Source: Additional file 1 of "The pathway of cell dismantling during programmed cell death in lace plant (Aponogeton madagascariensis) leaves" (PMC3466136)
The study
Lace plant leaves form holes by developmental programmed cell death (PCD) in areoles, the areas between veins. Death starts at the areole centre and spreads outward, stopping four to five cells from the veins. The authors use live imaging and staining to follow cell contents during this process.

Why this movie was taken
It is the long-term live recording of one developing window, initially focused on cells classed as early-PCD, with two cells of interest. Window-stage leaves from sterile culture were cut and mounted in distilled water; no stain is mentioned. Imaging is by light microscopy with DIC optics. Pink is anthocyanin in the vacuole, typical of control cells near the veins; green is chlorophyll in chloroplasts. It is a compilation of trimmed clips covering 72 h, about 100X sped up. Samples were rinsed, remounted and refocused every 6 h, so view and focus may jump between clips. No clock or scale bar is visible in the two frames checked; exact times of individual frames are not stated.

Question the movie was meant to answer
What visible changes, if any, occur in the pigmentation, organelles and overall structure of individual cells as a window develops, and when?

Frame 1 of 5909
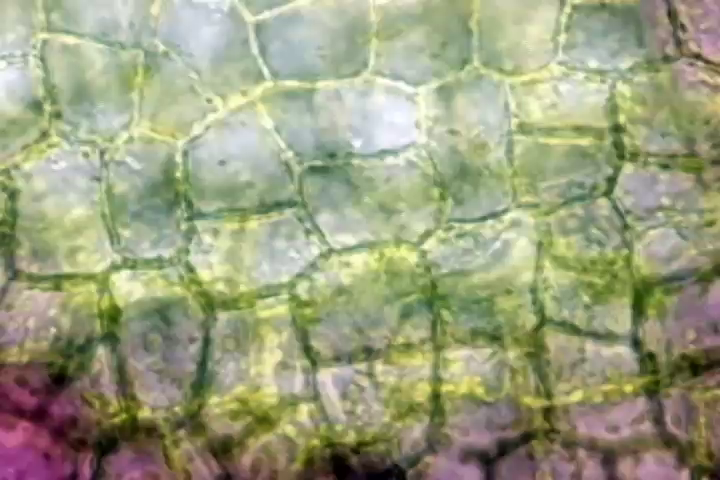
This young lace plant leaf is partway through removing a patch of its own tissue, and its cells already differ in how far they have gone. Each areole is a sheet of living cells bounded by veins. A typical cell has a cellulose wall, a large central vacuole and a thin layer of cytoplasm pressed against the wall, carrying the chloroplasts. Control cells near the veins store anthocyanin in the vacuole and survive, while cells nearer the areole centre lose it and die, opening a hole. The recording asks in what order a dying cell loses its pigments, organelles and wall.

Here anthocyanin remains strong in one corner and paler along the neighbouring margins, probably the vein-ward side. Most other cells have little or none, yet they keep chlorophyll, with chloroplasts lining the walls and gathering in bands across some cells. That pattern fits early PCD: vacuolar pigment is largely gone, but the photosynthetic organelles persist. The walls still form a continuous polygonal network without gaps, and no protoplast has clearly pulled away, so dismantling seems confined to cell contents so far. Overlapping cell layers could blur which cell owns some of the pigment, and one still frame cannot show whether cytoplasm is streaming or the vacuole membrane is intact.

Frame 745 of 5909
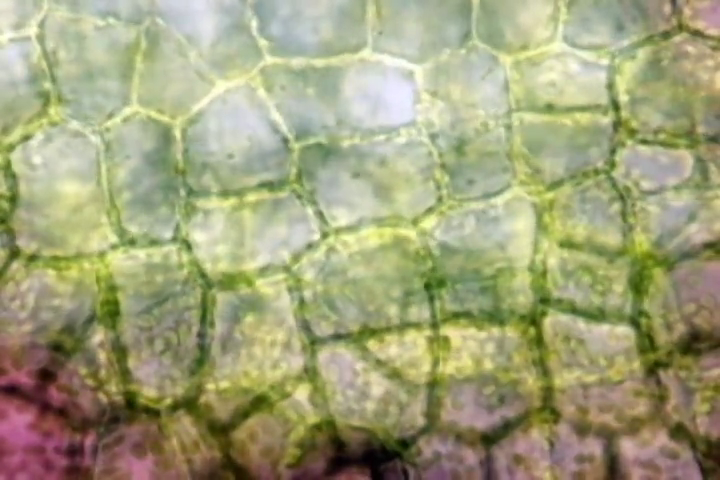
The early-PCD cells are still rearranging their contents, not collapsing. In a pale cell toward the areole interior, the authors' label marks an aggregate, a small bright cluster near the wall. It dims and brightens several times without leaving that end of the cell and is faint at the end, so movement or focus explains this better than breakdown. In lace plant leaves such aggregates contain mitochondria and appear as cells enter early PCD (PMC3118178), though these images cannot identify this one. Deeper in the areole, the authors then label transvacuolar strands: fine oblique lines crossing a cell. Strands of this kind need an intact vacuole membrane and active cytoplasm, so that cell is probably still alive.

Nearer the pigmented margin, chloroplasts that were packed in a bright band now appear as separate discs scattered across the cell faces, mostly within the first half of the interval. Streaming could redistribute them, though a shift in focus probably adds to the effect. Chlorophyll persists throughout. Cells in the corner keep strong anthocyanin, and the walls remain continuous. Pigment loss in the vacuole therefore precedes any visible structural failure.

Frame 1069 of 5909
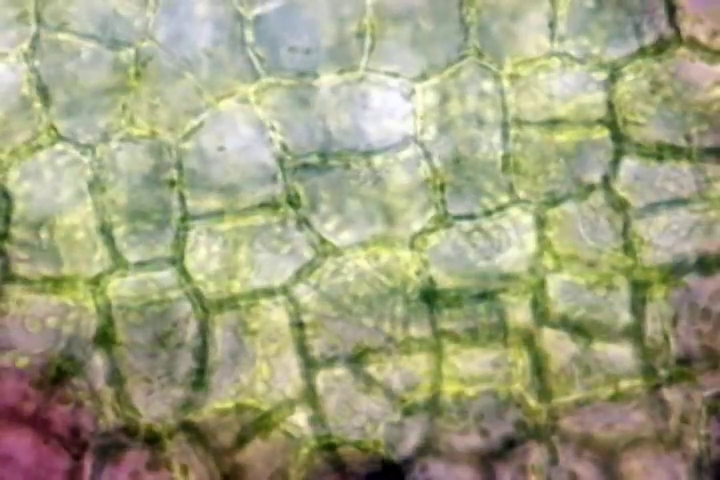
The early-PCD cells remain structurally intact, and the authors now label a small aggregate in one of them. It lies in a pale cell toward the areole interior, where a tiny dark speck sits in otherwise clear contents. The label marks an existing body: the same speck was there from the start of the recording. It is displaced slowly vein-ward and later lies back near its earlier position, while the cell's walls barely move. A body free to wander like this could be a small organelle aggregate carried by Brownian motion in the vacuole, or debris in cytoplasm beside it; without a stain its identity and any degradation remain guesses.

Near the pigmented margin, fine granules in one elongated cell change arrangement while its walls stay put, which suggests streaming or loose drift. Late in the interval, chloroplast-like discs abruptly stand out in several cells as wall contrast also changes, so refocusing explains this better than new organelles or a sudden redistribution. Chlorophyll and the corner anthocyanin persist, and no wall opens or protoplast clearly retracts: small aggregates are visible well before any collapse.

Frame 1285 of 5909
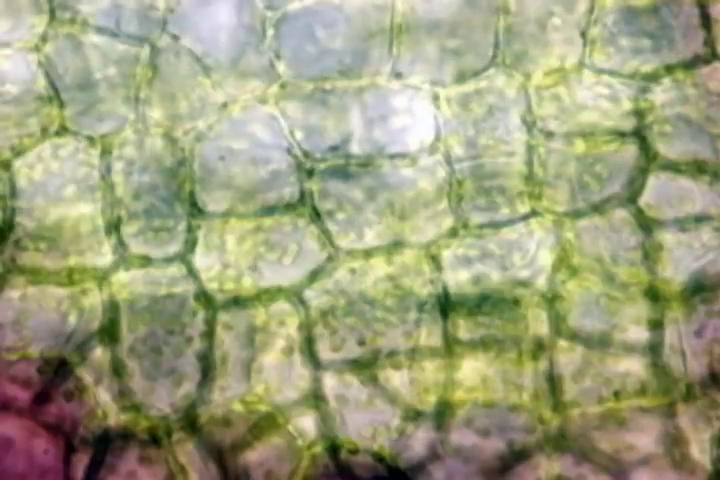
The early-PCD cells keep their overall organization, so dismantling remains slow and internal here. The small dark aggregate in the pale interior cell is still faintly visible at the end and sits slightly nearer one side wall. That suggests a persistent body that can drift or be carried by cytoplasm, although the images cannot show whether it lies inside the vacuole or beside it.

Toward the pigmented margin, chloroplasts and fine granules shift within cells whose walls persist. Streaming could move them, but wall outlines and thickness also change together, most clearly at the end, so much of the apparent rearrangement is probably a different focal depth through overlapping cells. The oblique chlorophyll-rich strands that stand out late and then break up cannot be read as organelle breakdown for the same reason.

Chlorophyll persists, anthocyanin remains strong in the corner cells, and no protoplast clearly retracts. Nothing yet marks a visible transition to collapse.

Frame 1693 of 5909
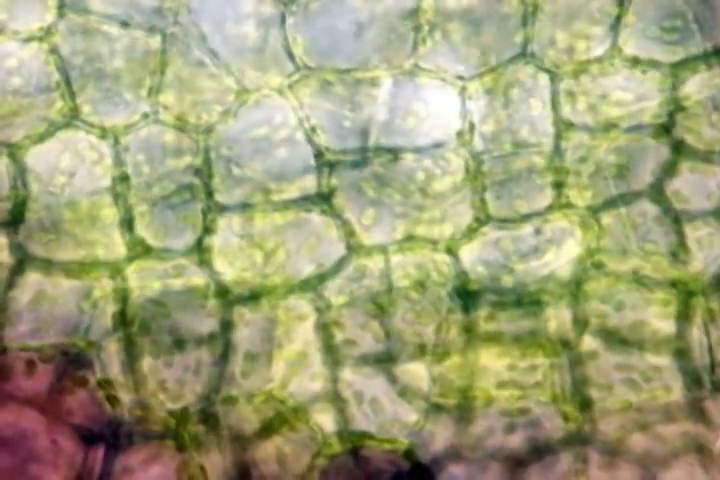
The early-PCD cells are still reorganizing their contents inside intact walls, most clearly in one pale, elongated cell between the areole interior and the pigmented margin. Bright material gathers toward one end and the vein-ward wall around mid-interval, with a dark oblique line along its edge. By the end it has given way to curved bands sweeping around the cell. Streaming cytoplasm and shifting strands around or across the vacuole would fit, which implies that this cell is probably still alive. A folding vacuole membrane is possible, but cannot be identified without a stain. The oval outline of these contents is not enough to show the protoplast retracting.

In cells closer to the margin, separate chloroplasts come into view and shift, but wall sharpness changes too, so focus contributes. The small dark aggregate in the interior cell is no longer distinct, through movement, loss of focus or breakdown. Chlorophyll and the corner anthocyanin persist, with no sign of collapse.

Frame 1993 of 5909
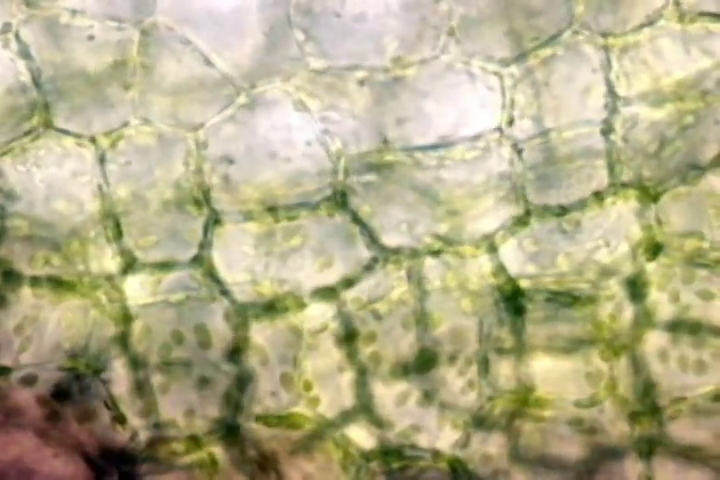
The interior early-PCD cells show clearer centres, and several small dark specks lie in the pale cells. The specks remain through the rest of the interval and could be aggregates like those labelled earlier, probably clustered organelles or cytoplasm, though they are unidentified without stain.

The change is abrupt, with lighting and focus shifting at once, probably at a clip break. Cells nearer the margin lose about as much of their chlorophyll colour across the same jump as the interior cells do, so the lighting explains that loss better than digestion of chloroplasts. Clearer centres could still mean thinner cytoplasm, but this step does not show it. In the elongated cell, curved bands are clear up to the jump; afterwards they are faint, among scattered chloroplast-like bodies and a thin peripheral layer. Its protoplast has not clearly shrunk.

Cells nearer the pigmented margin keep many separate, discrete chloroplasts, so dismantling there seems less advanced. The corner anthocyanin looks duller, which the lighting change could also explain. Walls stay continuous; no collapse is visible.

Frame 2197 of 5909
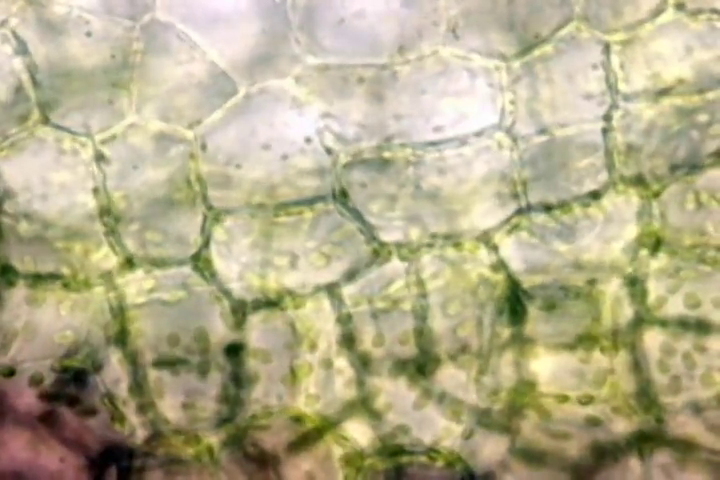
The early-PCD cells are still moving their contents, so they are probably alive despite their cleared vacuoles. In a pale polygonal cell between the areole interior and the pigmented margin, a small dark body appears among the chloroplasts, shifts across the cell within the first half of the interval and is then lost from view, while chloroplasts keep changing position across the cell face. The walls barely move by comparison. Actin-myosin streaming in the thin cytoplasm around the vacuole would explain this and needs energy and intact membranes; Brownian drift of loose particles and slow refocusing remain alternatives.

The specks in the paler interior cell persist but are rearranged, so they are probably mobile bodies rather than marks on the wall. Several chloroplasts are visible again in cells that had looked emptied, so the clearing I described earlier was at least partly focus. Chloroplasts also shift nearer the margin. Corner anthocyanin persists, and no protoplast clearly retracts.

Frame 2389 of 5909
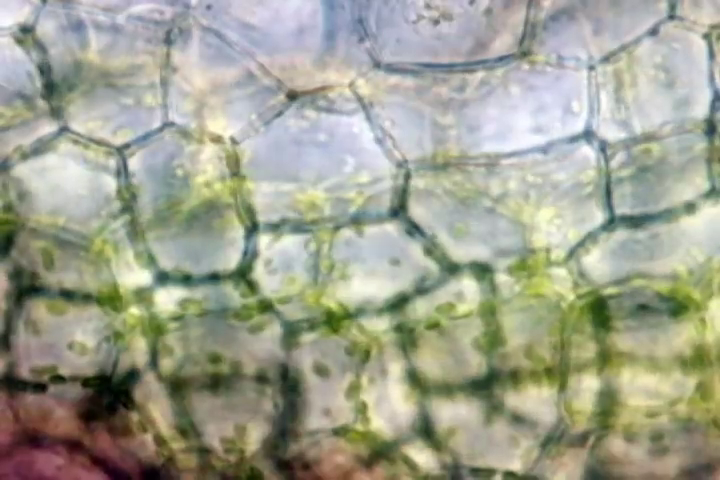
The deeper areole cells now show the first browning, while cells nearer the margin keep mobile contents. A short wall bordering the pale aggregate cell on its interior side is reddish brown, with a faint brownish haze along it. Oxidised phenolics could cause this; brown suberin rings are known around finished lace plant perforations (PMC5486552). The change comes with an abrupt shift in colour and focus, probably a new clip, so its onset was not seen.

The same shift brings chloroplast clusters into view between the areole interior and the margin, with thin lines meeting at them, and one line crosses a polygonal cell from wall to wall. These are probably chloroplast-lined walls and three-way junctions of an overlapping layer. Transvacuolar strands around a nucleus could look similar, but the lines keep fixed positions and no nucleus can be identified.

Before the jump, specks in the pale interior cell kept changing position, consistent with mobile aggregates, while the polygonal cell's face lost its discrete chloroplasts, partly through focus. A group of dark granules is now visible in a deeper cell, possibly another aggregate. Chlorophyll and corner anthocyanin persist, and walls remain continuous without clear protoplast retraction.

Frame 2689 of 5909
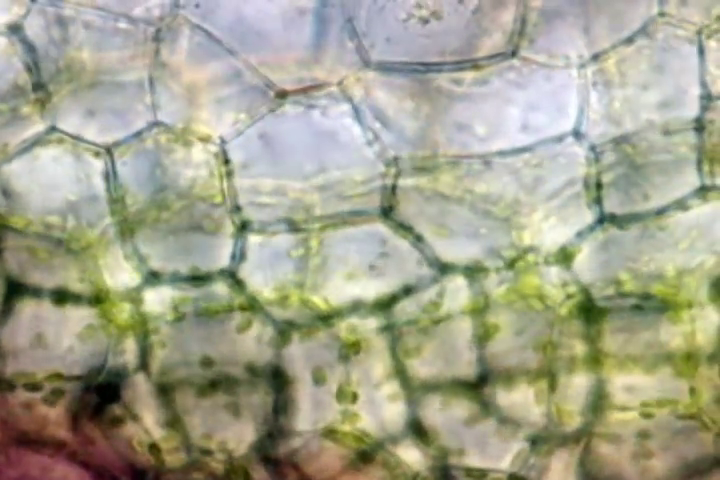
The cells between the areole interior and the margin keep moving chloroplasts, so they are probably alive. The line across the polygonal cell persists, probably a wall of the overlapping layer, while chloroplasts change position along it and the dense cluster at its vein-ward end spreads along the wall. In the cell below, a chain of chloroplasts becomes a few tight groups on a thin line, while a neighbouring chloroplast barely moves. Such selective movement fits actin-based transport in the thin cytoplasm along these walls better than a uniform focus change.

The clusters at the junctions loosen, one early and the other later as its chloroplasts come to lie nearer the wall, so these were temporary gatherings. In the polygonal cell, one dark speck is joined by two or three others, perhaps mobile aggregates gathering or new material coming into focus.

Fine arcs inside the walls of paler cells come and go, so they do not establish protoplast retraction. The browned wall beside the aggregate cell persists without spreading visibly, and the deeper granule group stays put. Chlorophyll, corner anthocyanin and walls persist.

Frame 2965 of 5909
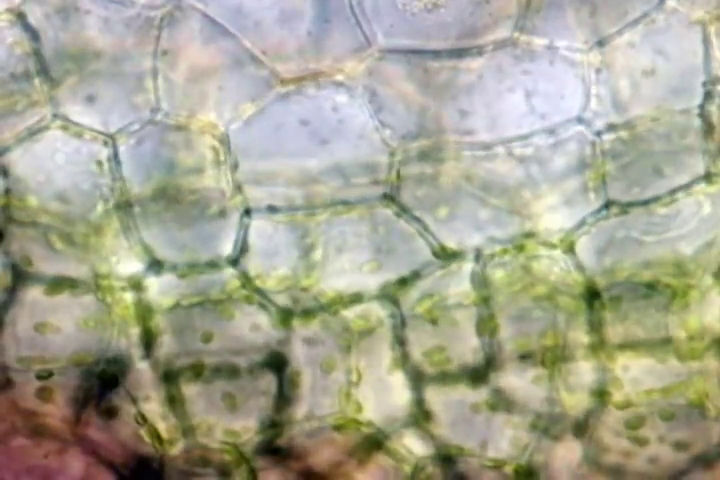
The early-PCD cells are still moving cytoplasm and chloroplasts, and one now shows what may be folded membrane. In the pale cell beside the dense chloroplast cluster, on its vein-ward side, fine wavy lines appear around mid-interval and remain to the end while the walls stay in place. They could be cytoplasmic strands or folds of the vacuole membrane, whose later failure would release degrading enzymes; without stain, and with focus drifting, neither can be confirmed.

The dense cluster itself loosens progressively, its chloroplasts spreading along the wall and across the cell below, which fits continued streaming. The polygonal cell's dark specks fade by mid-interval as pale chloroplasts come into view, so I cannot say they gathered or were degraded. Small specks stand out in several pale interior cells, probably helped by the focal change.

The deeper granule group stays put. Chlorophyll and corner anthocyanin persist, and no protoplast clearly retracts, so collapse has not begun visibly.

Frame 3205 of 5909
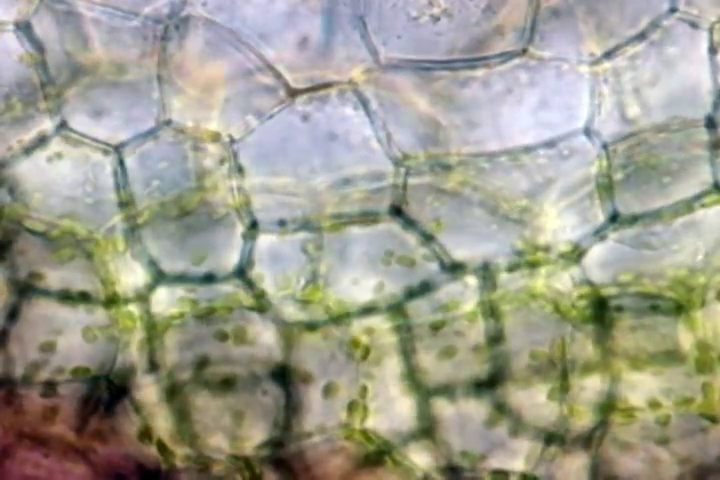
The early-PCD cells are still repositioning chloroplasts, so their cytoplasm probably remains alive and motile. Where the dense cluster had been spreading along a wall, chloroplasts gather again beside the neighbouring pale cell by mid-interval, then loosen. In a small cell closer to the pigmented margin, individual chloroplasts change position and spacing between fixed walls. Continued actin-based streaming would explain these local, reversible rearrangements, though drifting focus accounts for some of the chloroplasts that sharpen late. Fine lines fanning from the cluster's position at the end are probably walls of the overlapping layer rather than cytoplasmic strands.

The wavy lines in the pale cell persist past mid-interval, then largely disappear, leaving a clear interior. Strands could have moved or a folded membrane relaxed, but the late focal change is at least as likely, so they are no evidence of vacuole rupture. Specks in the interior cells also become fainter, which cannot be taken as degradation.

The browned wall beside the aggregate cell and the brownish haze near it remain. The deeper granule group stays put; chlorophyll, corner anthocyanin and walls persist, with no clear protoplast retraction.

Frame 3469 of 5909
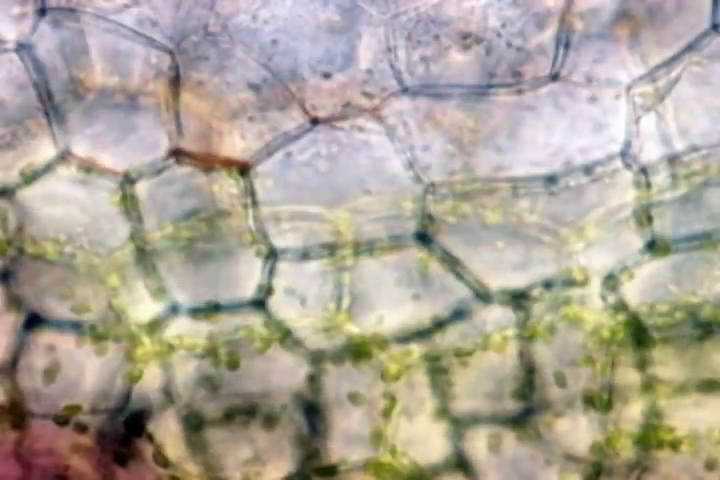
The deepest cells in view now look more advanced while those near the margin still move chloroplasts, so late dismantling and live cytoplasm coexist. After an abrupt view change, probably a new clip, a second wall of the pale aggregate cell's interior neighbour is strongly brown, with a brownish haze, and stays so; dark granules are scattered widely through the cells deeper in the areole. These cells could have reached late PCD during the unrecorded gap, though a better focal plane contributes and their collapse was not seen. Oxidised phenolics from dying cells could cause the browning.

In the aggregate cell, the same cell that held the small aggregate, the authors label a large aggregate: a loose group of small bodies, several times wider than the earlier speck. Growth would fit continued gathering of organelles; in lace plant PCD, larger vacuolar aggregates occur in cells nearer death (PMC6817616). No continuous enlargement was seen. The bodies spread, become clearer later, then fade.

Nearer the pigmented margin, chloroplasts shift along walls, consistent with streaming. Corner anthocyanin persists, and no protoplast clearly retracts.

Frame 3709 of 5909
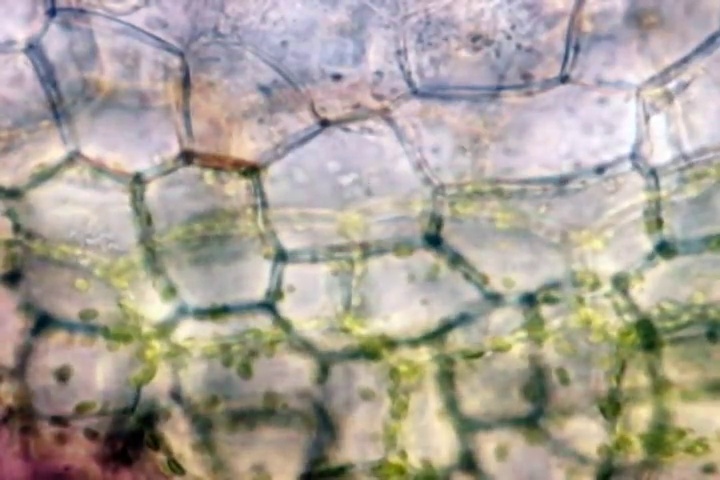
The early-PCD cells carry on two processes together: moving chloroplasts near the margin and debris in the interior cells. In the overlapping layer beside the polygonal cell, fine lines meet at a chloroplast-bearing point, probably a three-way wall junction. By mid-interval, chloroplasts form a short column from there along the wall running vein-ward; by the end they have loosened and the lines are fainter. Just below, chloroplasts shift along a wall while one in the neighbouring cell face hardly moves. This selectivity fits continued actin-based transport, although the late fading is probably focus.

In the pale aggregate cell, small rounded bodies become clearer and remain as a loose group, arguing against their earlier fading being breakdown. They could be organelles or debris in or beside the vacuole. The deeper granule group looks denser and more widely speckled, possibly more advanced degradation or a better focal plane.

The browned wall persists without spreading visibly. Chlorophyll, corner anthocyanin and continuous walls remain, with no clear protoplast retraction.

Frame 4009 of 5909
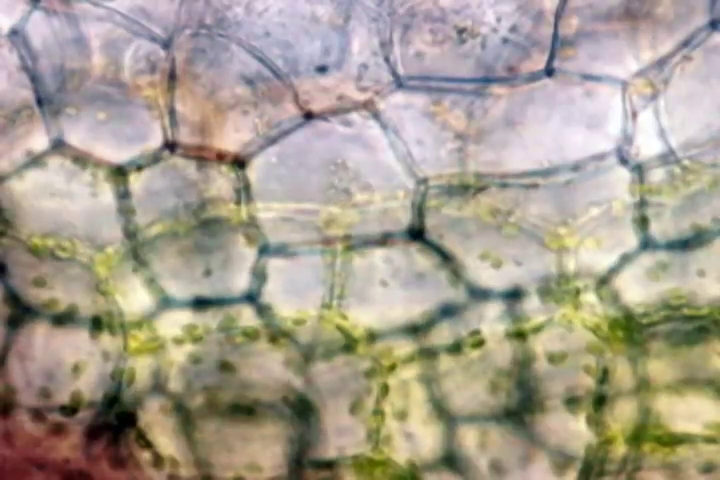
The cells nearer the pigmented margin still redistribute chloroplasts, so they are probably alive, while an interior cell beside the browned one shows what may be the first sign of its final phase. After an early shift in view or focus, a rounded, bright-rimmed body, probably its nucleus, lies against the side wall it shares with the browned cell, and it stays there to the end. In lace plant PCD, a swelling vacuole pushes the nucleus against the wall before the vacuole membrane ruptures, so this position could mark that stage, but a nucleus can also lie at a wall in a healthy cell.

Nearer the margin, chloroplasts line cell borders like beads. Late in the interval one such column thins, leaving a bare boundary, as more chloroplasts appear along the adjoining wall and cell faces. Actin-based movement fits this, though focus may contribute.

In the pale aggregate cell, the scattered bright bodies are less evident after the shift, and a granular cluster then emerges near the vein-ward side and extends inward. It could be gathering aggregate or deeper material coming into focus. The browned wall, corner anthocyanin and continuous wall network persist, with no clear collapse.

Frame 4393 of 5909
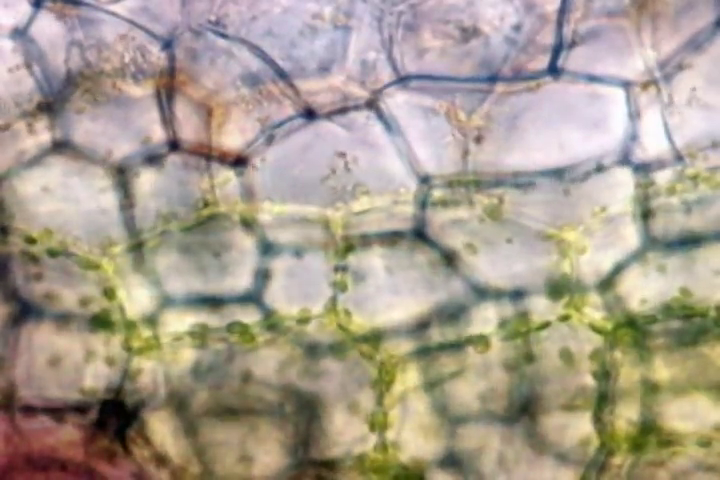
An interior cell beside the browned one now passes from slow dismantling to collapse. Its nucleus, lying against the side wall where the authors label nuclear displacement, quickly condenses: a pale, bright-rimmed disc shrinks by about a third across to a compact body with a dark centre. In the authors' account of lace plant PCD, a swelling vacuole displaces the nucleus, the vacuole membrane then ruptures, and the nucleus condenses. Condensation therefore suggests that rupture had probably happened, although the rupture itself is not resolved here.

Plasma membrane collapse is labelled next. The condensed nucleus loses its bright rim and outline, the surrounding contents crumple into granules and wavy edges, and brownish debris is clumped there by the end. This is much faster than the preceding changes, and the walls persist, so protoplast death precedes wall loss.

Focus drifts toward the deeper layer, sharpening its three-way wall junctions. Toward the margin these walls are lined with chloroplasts; toward the interior they carry brownish clumps, consistent with death spreading outward. The granular cluster in the pale aggregate cell persists and may belong to either layer. Chloroplasts and corner anthocyanin remain near the margin.

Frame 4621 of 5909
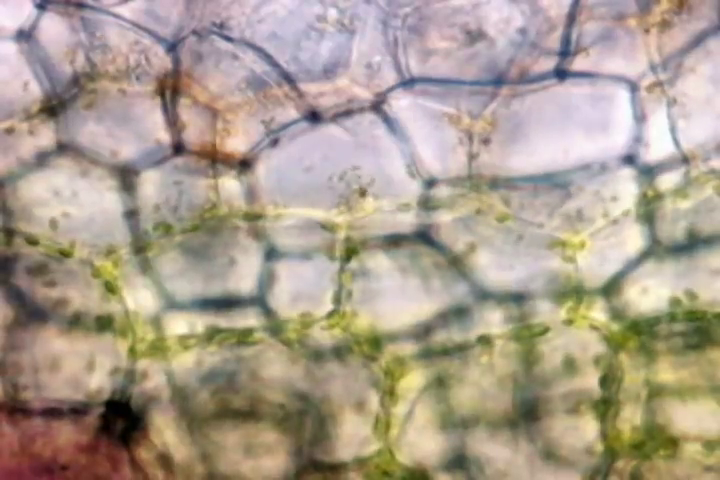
The deeper-layer cells between the collapsed interior and the pigmented margin are still moving chloroplasts, so death has not visibly swept through them after the neighbour's collapse. Along one wall just vein-ward of the browned area, a chloroplast appears early and two sit side by side later. At a nearby three-way junction, separate chloroplasts draw together by mid-interval and stay bunched. Others change spacing while the wall network keeps its shape, so actin-based transport is likely, though slight focal drift contributes.

In the pale aggregate cell, the granular cluster first draws back toward its vein-ward wall, then extends inward again as finer specks. This reversible movement suggests loose or cytoplasm-carried material rather than steadily growing debris; Brownian motion is also possible.

The browned walls and nearby debris barely change, as expected of material no longer moved by living cytoplasm. Chlorophyll and corner anthocyanin persist, walls remain continuous, and no further collapse is visible.

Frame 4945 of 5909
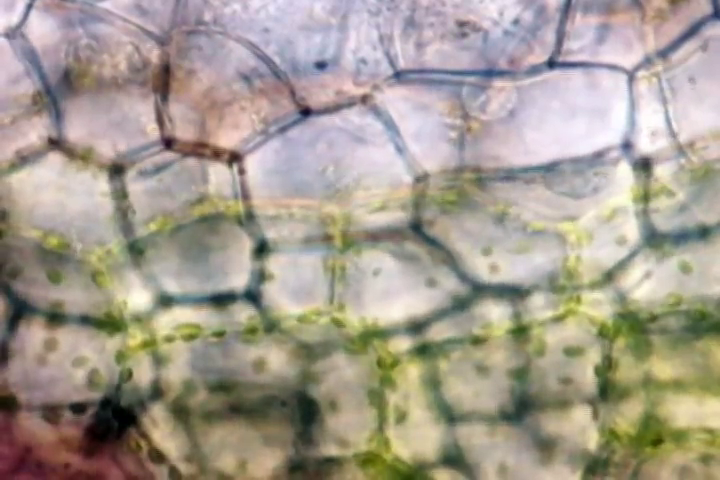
The cells vein-ward of the collapse still redistribute chloroplasts, so their cytoplasm is probably alive and motile. After an abrupt change in view, probably a new clip, chloroplasts leave one deeper-layer wall, exposing it as a thin double line by mid-interval, then a few line it again. Single chloroplasts also come to lie across the neighbouring cell's face. Actin-based transport fits these local changes, though focus contributes.

A rounded, bright-rimmed body, several chloroplasts wide, is now visible against the interior-side wall of a pale cell beside the aggregate cell and stays put. It is probably a nucleus pressed to the wall, as in the cell that collapsed; a membrane vesicle is also possible. In the next cell toward the margin, a shallow, granule-filled dome against the wall comes into view. It resembles nuclei pressed to the wall by swelling vacuoles in other lace plant leaves, though a protoplast beginning to retract or an underlying cell's edge cannot be excluded. Neither was seen forming.

The aggregate cell's granular cluster becomes fainter at the jump but stays in place, and its particles sharpen again late, so focus explains the change better than breakdown. Browned walls persist in the collapsed region, as does the margin's anthocyanin, and no new collapse is seen.

